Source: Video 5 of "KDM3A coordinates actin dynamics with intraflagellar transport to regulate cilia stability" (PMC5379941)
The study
The authors ask whether the histone demethylase KDM3A, which is also found in the cytoplasm, has a role in primary cilia, the actin cytoskeleton and intraflagellar transport. They use human hTERT-RPE1 cells and mouse embryonic fibroblasts, with and without functional KDM3A.

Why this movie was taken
It is part of the work on where KDM3A is in the cell. Cultured cells express GFP-KDM3Ai2, a short isoform that has the functional domains of full-length KDM3A but lacks a nuclear localization signal, together with ARL13b-RFP, a marker of cilia. Left panel: merge, GFP-KDM3Ai2 in green and ARL13b-RFP in red. Right panel: GFP-KDM3Ai2 alone in grey. The printed clock runs from 0 to 190 s over 20 frames, about 10 s apart if evenly spaced. Live imaging in the paper used a confocal microscope with a 40x dry lens. The cell line, genotype and serum condition are not stated for this movie; whether the focal plane was held constant is not stated. No scale bar is visible in the frames shown.

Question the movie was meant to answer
Where in the cell is GFP-KDM3Ai2 found, and how does its distribution compare with that of ARL13b-RFP?

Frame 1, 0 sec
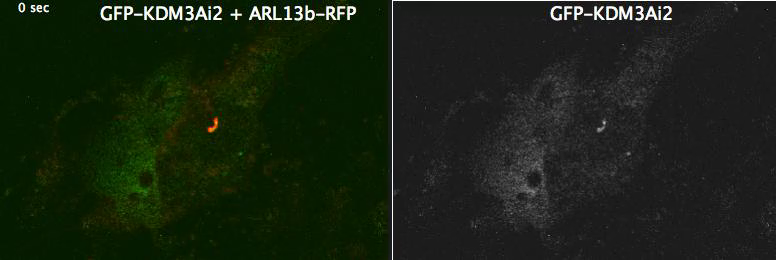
The system is a cultured mammalian cell with a primary cilium, the single microtubule-based antenna that grows from the mother centriole. ARL13b, a lipid-anchored small GTPase, is concentrated in the ciliary membrane, so ARL13b-RFP outlines the organelle. In other work, intraflagellar transport trains carry cargo along the axoneme, and a barrier at the ciliary base limits which proteins enter. KDM3A is best known for demethylating histone H3K9 in the nucleus; because the i2 isoform lacks a nuclear localization signal, it lets the authors ask where the cytoplasmic protein goes, including whether it reaches the cilium.

The cell already has a cilium, a short, curved rod strongly labelled by ARL13b-RFP. GFP-KDM3Ai2 spreads diffusely through the cell body and a tapering extension, and it is also concentrated along the cilium, with a bright patch near each end; which end is the base cannot be told. Some RFP bleed-through could contribute to that ciliary signal. The dimmer area beside and beneath the cilium is probably the nucleus, which would fit the missing localization signal, but it may be thinner cytoplasm. Weak ARL13b-RFP lines part of the border between this area and a brighter GFP area, so the brighter area is probably a second cell, with some ARL13b outside the cilium in the membrane where the two meet. Round gaps in the brighter area exclude GFP and are probably vacuoles, though nucleoli remain possible without a DNA marker.

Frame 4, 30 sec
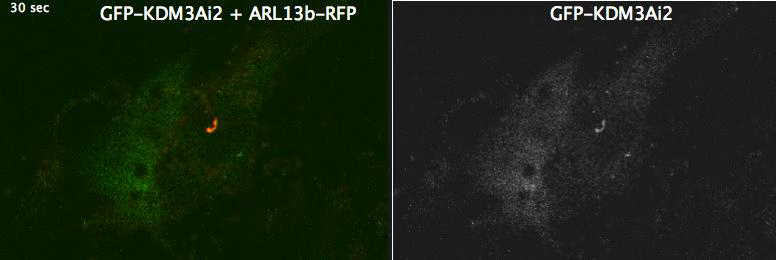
The cilium keeps GFP-KDM3Ai2 along its length over these 30 s, and its position and curvature barely change, so the enrichment persists rather than being a brief passage of protein. The signal follows the ARL13b-RFP-labelled curve, with only slightly more at the hooked end. ARL13b-RFP fades in the cell's tapering extension by about a quarter and by a smaller amount in the cilium, where the display is near saturation, while GFP holds in both places. RFP bleaching explains this, and because ciliary GFP does not fall with RFP, bleed-through becomes a less likely full explanation. A steady level could reflect a retained pool or balanced entry and exit. In kidney cells transport trains move at about 0.45 µm/s [PMC4171540], or some 4.5 µm between frames, so 10 s sampling would miss most of their movement.

In the brighter area, the larger GFP-excluding body moves by more than half its own width between 10 and 20 s and then looks fainter, while the smaller one below it stays in place. This independent movement favours vacuoles over nucleoli; the fainter centre probably means it has also moved partly out of the focal plane. A small GFP-positive spot near the far cell edge persists almost in place, possibly a vesicle or an aggregate.

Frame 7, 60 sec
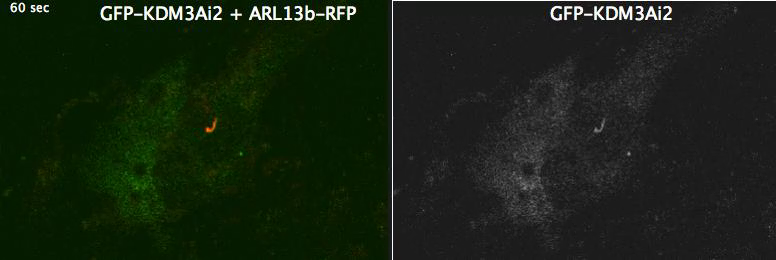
GFP-KDM3Ai2 stays enriched in the cilium through a full minute, still following the ARL13b-RFP-labelled membrane, while the rest of the protein remains diffuse in the cytoplasm. The signal is now clearly unequal, about one and a half to two times stronger in the hooked end than in the longer limb. ARL13b-RFP is also stronger there, so a ciliary tilt that holds this end better in focus could explain part of the difference. No spot can be followed along the cilium, so the movie still cannot separate retained protein from steady exchange, with or without intraflagellar transport.

The cilium keeps its place and its overall bend. At 50 and 60 s its longer limb looks thinner and straighter, which makes the hook at the other end stand out, but the rod as a whole has not straightened. A slight tilt relative to the focal plane could do this; it is not evidence of growth or active beating. Faint ARL13b-RFP lies near the straighter end, possibly a membrane pool close to the ciliary base, but this is too weak to assign polarity.

The larger GFP-excluding body stays in place with a soft edge, so this interval adds nothing to the vacuole reading. The GFP-positive spot near the cell edge also persists almost in place, as expected of a tethered vesicle or an aggregate rather than motor-driven cargo.

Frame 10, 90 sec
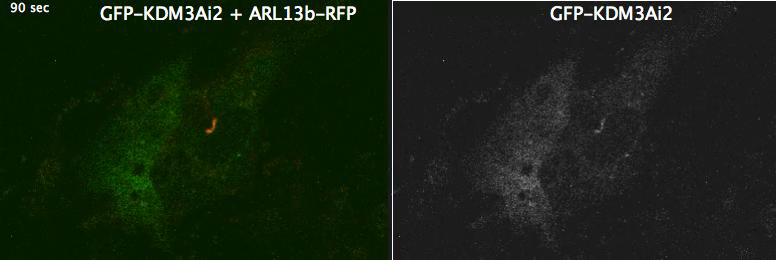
The cilium still holds GFP-KDM3Ai2 at 90 s, so the enrichment lasts through roughly half the movie, but the organelle begins to straighten from 70 s and its hook opens. Its outline becomes slightly longer as it does so. A flexible axoneme unbending, or a cilium tilting further into the focal plane, could both do this; actomyosin activity at the base can also move primary cilia in other work [PMC7105448], so the force cannot be named.

Ciliary GFP and ARL13b-RFP now weaken together, mostly by 90 s, and the hooked end loses its excess of both. RFP in the cell's extension barely falls over the same 20 s, so bleaching alone does not explain the ciliary loss. By 90 s the neighbouring bright area sharpens. These opposite changes fit a small focal shift or tilt better than protein leaving the cilium, and because both labels fall they no longer help to judge bleed-through.

The faint ARL13b-RFP streak beyond the straighter end recurs, so it is probably real membrane: a pool near the base, or an out-of-focus stretch of cilium.

The smooth GFP-poor oval beneath the cilium has kept its place and outline, with about two thirds of the surrounding cytoplasmic signal. This favours a nucleus from which this isoform is largely excluded over a patch of thin cytoplasm. The GFP-positive spot dims from 80 s with little displacement, through defocus or bleaching rather than demonstrable transport.

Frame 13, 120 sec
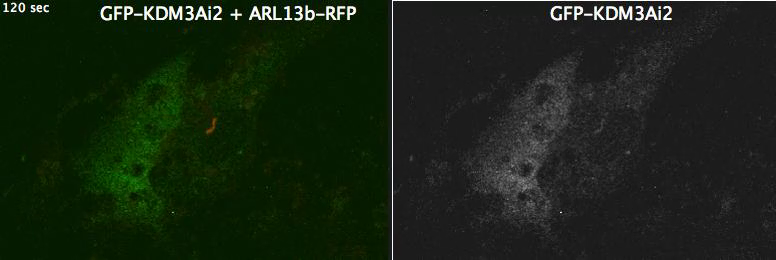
The cilium stays in place and continues to straighten, but its GFP-KDM3Ai2 signal, still clear at 100 and 110 s, drops to a faint line by 120 s. ARL13b-RFP dims there too, by about a third since 90 s, whereas both labels hold steady in the same cell's extension and the neighbouring bright cytoplasm brightens and sharpens. The steady extension argues against bleaching as the main cause, so the simplest explanation is that the focal plane has moved off the cilium and further into the bright cell. Partial exit of KDM3Ai2 cannot be excluded, and because both labels fall, this interval does not help rule out bleed-through.

In the bright area, a larger GFP-excluding body near the upper end, only faint before, and another midway become distinct, joining the two lower ones. They came into better focus rather than formed. Their spread along the cell fits vacuoles better than nucleoli, although the largest could be part of a nucleus. The ciliated cell also holds a few small GFP-poor round bodies near the border, separate from its larger nuclear oval, so such bodies are not limited to the brighter cell.

The GFP-positive spot near the far edge brightens at 100 s and then weakens again, so defocus contributes to its dimming.

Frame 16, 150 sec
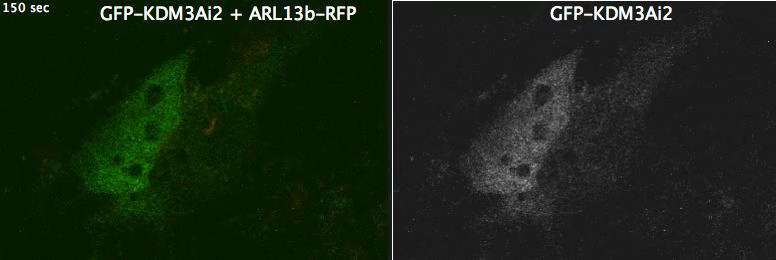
The cilium still carries GFP-KDM3Ai2: its faint line at 120 s becomes somewhat clearer at 130 and 140 s, following the ARL13b-RFP-labelled rod, before falling to a barely visible trace at 150 s. The recovery is partial and does not return to the 110 s level, so it shows that a ciliary pool remains but does not rule out some loss. By 140 s the rod is the straightest it has been, with its former hook almost opened out.

At 150 s ARL13b-RFP falls by about 40% and the GFP-positive spot near the far edge disappears, while the bright cytoplasm and its GFP-excluding bodies sharpen. The nuclear oval of the ciliated cell also loses contrast. Structures lost together as others come into focus point to a change of focal plane, not emptying of the cilium. The cilium therefore probably lies at a different height from the sharp section of the bright cell; whether above or below cannot be told.

At 150 s the bright area shows several sharply bounded GFP-excluding bodies of different sizes, more convincingly vacuoles than nucleoli; they were already faintly visible, so they did not form now. Its crisp margin against the dimmer ciliated cell strengthens the reading of two cells expressing different amounts of the protein.

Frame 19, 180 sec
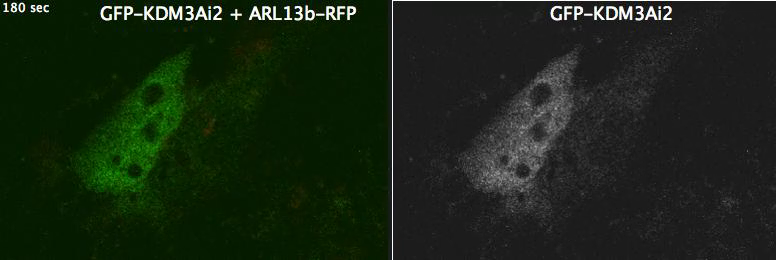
The cilium keeps at most a trace of GFP-KDM3Ai2 at 160 s, and by 170 and 180 s the enrichment cannot be told from the surrounding cytoplasm; unlike the dip at 120 s, this low level lasts. ARL13b-RFP still marks the same site, but only as a short, faint remnant, so the cilium is still there and probably mostly out of the focal plane. Its weaker GFP signal would disappear into the cytoplasmic background first. Exit of KDM3Ai2 remains possible but cannot be tested here, because the RFP remnant shows the cilium is poorly sampled. The nuclear oval of the ciliated cell is also much less distinct than before, as expected if the plane is leaving that cell's nucleus as well.

The bright cell stays filled with diffuse KDM3Ai2. Its GFP-excluding bodies keep their places and stay sharp, with no visible fusion; the largest now looks round like the others, making it more likely a vacuole than part of a nucleus. This cell therefore shows no clear nucleus-sized shadow: the plane may miss its nucleus, or some protein may enter it at higher expression.

Diffuse ARL13b-RFP in the ciliated cell's tapering extension persists, perhaps a non-ciliary membrane pool.

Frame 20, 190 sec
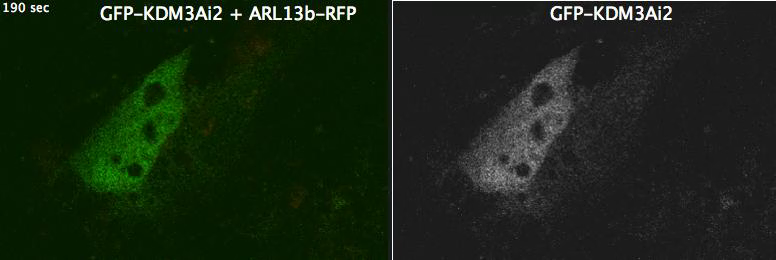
The two cells change little in this last interval. KDM3Ai2 still fills the bright cell's cytoplasm around the same GFP-excluding bodies; the middle one looks slightly narrower, which could be a deformable vacuole or a new section through it. The ARL13b-RFP remnant of the cilium fades further but stays in place, with no KDM3Ai2 enrichment beside it. The ciliated cell's own cytoplasmic GFP is slightly dimmer and its nuclear oval is hardly visible, while its neighbour stays bright and sharp, so the focal plane is probably still leaving that cell, and emptying of the cilium is not shown.

Over the whole movie, KDM3Ai2 is mainly a diffuse cytoplasmic protein that is also enriched along the ARL13b-labelled cilium in every frame from 0 to 140 s, strongly for about 80 s and then weakening along with ARL13b-RFP. This supports a ciliary pool, though bleed-through is not formally excluded. Whether the pool is retained, diffuses or is carried by intraflagellar transport remains unresolved. The GFP-poor oval in the ciliated cell, stable until about 140 s, probably is a nucleus largely lacking this isoform, but without a DNA marker that is not proven.

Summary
A primary cilium is a membrane-covered microtubule antenna whose base limits which cytoplasmic proteins enter. Here ARL13b-RFP marks the cilium of one cell, and KDM3Ai2 spreads diffusely through its cytoplasm and more strongly through what is probably a neighbouring, higher-expressing cell. KDM3Ai2 is enriched along the cilium in every frame from 0 to 140 s: near both ends at first, mainly in the hooked end at 40–70 s, then evenly. The cilium stays in place and keeps its bend until 60 s, then straightens progressively and is nearly straight by 140 s. Its KDM3Ai2 signal holds for about 80 s, weakens with ARL13b-RFP, dips at 120 s, partly recovers at 130–140 s, and is a trace at 150–160 s and indistinguishable from background by 170–190 s. Meanwhile the bright cell brightens and sharpens and its round GFP-excluding bodies become distinct. RFP bleaches early throughout the ciliated cell; later, both labels fall in the cilium while the cell's extension holds steady to 140 s, which fits a focal shift better than KDM3Ai2 leaving, although partial exit is not excluded. No cargo can be followed along the cilium. Intraflagellar transport at about 0.45 µm/s in kidney cells [PMC4171540] would cover some 4.5 µm between frames, so 10 s sampling is too slow to see most of it.

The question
The movie answers the question partly. KDM3Ai2 is mainly cytoplasmic, and a smaller pool coincides with ARL13b-RFP along the cilium, most clearly at 0–80 s and more weakly to 140 s. ARL13b-RFP is much more restricted to the cilium, with only faint signal in the cell's extension, a streak beyond one end of the cilium and, early on, the border between the two cells. In the first minute ciliary GFP holds while RFP fades, which argues against bleed-through as the full explanation but does not exclude it; later the two fall together and add nothing. A smooth GFP-poor oval in the ciliated cell, at about two thirds of the cytoplasmic signal until about 140 s, is probably a nucleus largely lacking this isoform. The frames from 150 to 190 s cannot show absence from the cilium, because it is poorly sampled. Only one cilium is seen, and the movie does not resolve membrane from axoneme, base from tip, or transport mechanism.

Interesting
1. The bright cell contains several round GFP-excluding bodies, and the ciliated cell has a few. One moves by more than half its width between 10 and 20 s while its neighbour stays put. They are probably vacuoles or macropinosomes (moderate confidence). Similar dark bodies occur in cells labelled parental or wild type in the paper's Videos 1 and 2, so they are probably not specific to GFP-KDM3Ai2. Dextran uptake, LAMP1 and a DNA dye would identify them.

2. The ciliated cell shows a nucleus-like shadow, but the bright cell shows none. Some protein might enter the nucleus at high expression, or the plane may miss it (low confidence). Z-stacks with a DNA dye, across expression levels, would tell.

3. The cilium opens from a hook to a nearly straight rod between 60 and 140 s, and its outline lengthens slightly. Unbending of a flexible axoneme and tilt are both possible, with some of the length due to blur; an effect of KDM3Ai2 on ciliary mechanics is speculation (low confidence), since a wild-type cilium in Video 2 also hooks and straightens. Fast three-dimensional imaging with a basal-body marker, comparing cells with and without KDM3A, would separate these.

